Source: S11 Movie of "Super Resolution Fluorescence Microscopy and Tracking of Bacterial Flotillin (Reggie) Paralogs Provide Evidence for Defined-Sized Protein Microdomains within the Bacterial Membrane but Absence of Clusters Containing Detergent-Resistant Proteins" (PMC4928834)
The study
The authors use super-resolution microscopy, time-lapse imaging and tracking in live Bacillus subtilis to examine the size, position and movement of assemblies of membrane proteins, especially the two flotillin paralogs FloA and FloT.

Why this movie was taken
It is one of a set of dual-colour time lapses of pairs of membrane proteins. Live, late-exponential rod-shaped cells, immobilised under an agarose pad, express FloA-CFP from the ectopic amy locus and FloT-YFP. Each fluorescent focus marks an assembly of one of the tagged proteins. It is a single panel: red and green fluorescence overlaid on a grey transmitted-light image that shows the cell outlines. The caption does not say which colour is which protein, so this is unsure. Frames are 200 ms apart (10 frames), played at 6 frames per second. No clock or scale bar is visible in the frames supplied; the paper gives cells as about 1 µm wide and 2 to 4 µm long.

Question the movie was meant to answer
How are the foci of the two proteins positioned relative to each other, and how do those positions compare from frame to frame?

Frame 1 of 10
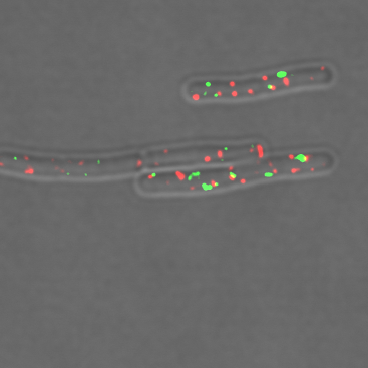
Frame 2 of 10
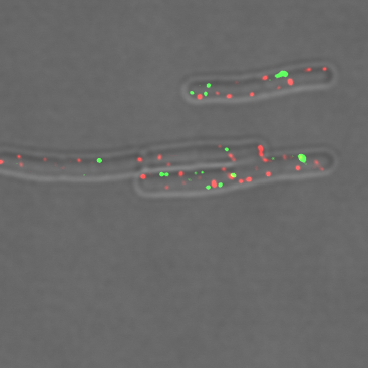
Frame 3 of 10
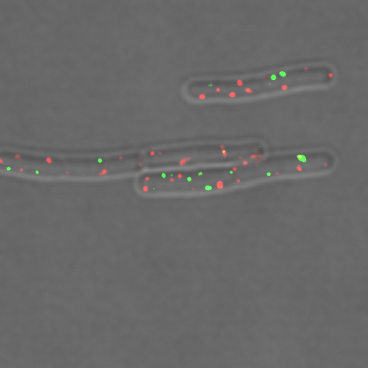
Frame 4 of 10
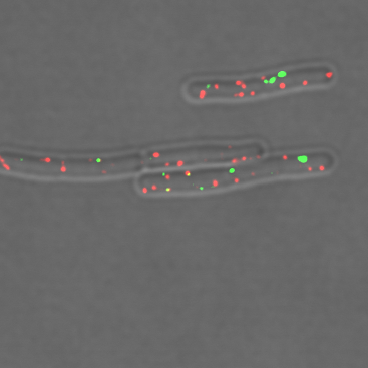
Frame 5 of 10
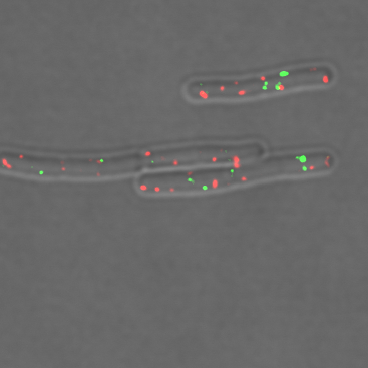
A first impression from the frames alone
A rarer-paralog assembly and a common-paralog assembly remain close neighbours, mostly without overlapping. Frames: a rarer-paralog focus or cluster lies near the same stretch of the free side in every frame. It starts as a large patch, is weak in 4 and 6, and ends a modest distance further toward the near pole. A common-paralog focus lies within about half a cell width on its far-pole side in frames 1-7 and 9-10. I see none there in 8. The two touch or overlap only in some frames. Overlap scoring calls this contact turnover, but the adjacency itself largely persists. Inference: the two may share a neighbourhood (a crowded or fenced membrane region, or a common anchor) while forming separate clusters. Chance neighbours in a dense cell are the main alternative.

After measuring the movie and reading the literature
Two flotillin clusters stay neighbours about two seconds
In one bacterial cell a cluster of one flotillin protein had a cluster of its sister protein within about 0.3-0.6 micrometres in nine of ten frames, but slow, unrelated clusters that start this close often do the same, so a shared home is not shown.

What could not be tested comes first: 200 ms sampling cannot prove that the same assemblies are followed, there is no membrane marker, and this is the only FloA/FloT movie. The cause of the closeness is therefore open.

What is seen is sound. On the free side of one rod a focus of the rarer paralog (green, probably FloT-YFP: the paper finds FloA more numerous and faster, and Fig 6F paints FloA-CFP red) appears in ten of ten frames. A red focus lies on its far-pole side within 12.5 px (half a cell width) in eight and within 15 px in nine, about 0.3-0.6 µm away. Frame 8 truly lacks it.

Slow motion in a crowded cell can explain this. With the paper's diffusion constants, unrelated assemblies starting this close reach nine of ten frames within 15 px in 85-98% of simulations. With the larger steps measured here, taken as wholly real, the figure falls to 47%. Unrelated tracks of the same movie stay close throughout in 47% of surrogates, but only 14% when this green track is used. The pair is thus somewhat tight, not extraordinary. It is one of five persistent pairs.

Several tests lean toward a shared neighbourhood. No common shift of the red channel reproduces the site, which was however chosen for its persistence. Green foci in this rod have red neighbours within 8 px in 57%, against about 40% after shifting or jittering; the other two cells do not show a significant excess at that distance, though the top rod has one at 12.5 px. Over the whole movie, matched frames beat shuffled frames at half a cell width (0.786 against 0.723, p=0.005), but not at 8 or 15 px, not in any one cell alone, and only marginally at a lower threshold. A similar weak excess appears for FloA with FtsH, which the paper treats as non-partners. At the site itself, shuffling red in time gives p=0.064 and 0.16.

The method does detect partners: in S10 98% of red foci have green within 2 px, against 3.3% here, and matched frames exceed shuffled ones there.

The source paper already says that FloA and FloT do not track together in this movie, and that domains come only transiently close and may pass each other; it does not measure neighbour residence. PMC4409396 instead reports partial overlap. I judge slow, separate neighbours most likely (about 75%), and a shared zone possible (about 15%) but unproven.

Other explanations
Shared neighbourhood, fence or anchor (about 15%). For: in the lower rod 57% of green foci have red within 8 px, vs 41% under shifts and 39% under jitter (p=0.003); without the focal site 57% vs 42%, p=0.062. Also item (d). Against: the 8 px excess is not seen in the other 2 of 3 cells (top rod 34% vs 40%; upper filament 43% vs 34%, p=0.26). Top rod shows one at 12.5 px instead (86% vs 73%, p=0.009), so the distance is not consistent. Within single cells matched frames never beat shuffled ones (p 0.16-0.62). A weak matched-frame excess also occurs for a non-partner pair (S6 FloA/FtsH, 8 px, p=0.012), not S7-S9.
Identity swapping (about 30%, can coexist with either): red vanishes in 8; green splits in 1, 2, 6, 9; 200 ms sampling cannot exclude it.
Uneven visible membrane or focus that changes between frames (can coexist): could raise both static and matched-frame neighbours; no membrane marker, untested.
Co-migrating complex (under 5%): separation varies 7-15 px; step correlation not significant.
Channel offset (under 1%) and drift (excluded).

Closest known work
PMC4928834 (source, opened): nearest. Same movie; separate clusters, independent motion, transient proximity. Scores overlap and co-movement, not neighbour residence; that residence measurement is all that is left as new.
PMC4409396 (opened, passages): FloA-FloT dual label at 1 s; FloT converges with FloA in a subset of foci (R² 0.81). Claims overlap; here mostly side by side.
PMC7360373 (opened, passages): cites the source for no colocalization and different dynamics; no neighbour analysis seen.
PMC3551649 (opened, passages): mobile FloT foci; no FloA-FloT pairing seen.
PMC11217499 (not opened, search abstract): membrane topography can create false clustering.

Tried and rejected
Zone common to all cells: 8 px excess in 1 of 3 cells. Joint stepping: p=0.058; the three other persistent pairs with enough steps gave -0.14 to 0.2. My first reading of the pooled time-offset test quoted only lag 4-6 (0.47 vs 0.48 at lag 0, 8 px); lags 1-3 are lower (0.39-0.41), so I replaced it with the full shuffles. Drift excluded. Needed but not possible here: faster tracking, a membrane marker, more FloA/FloT cells. Automatic linking may swap identities; radius and threshold tests are uncorrected for multiplicity.

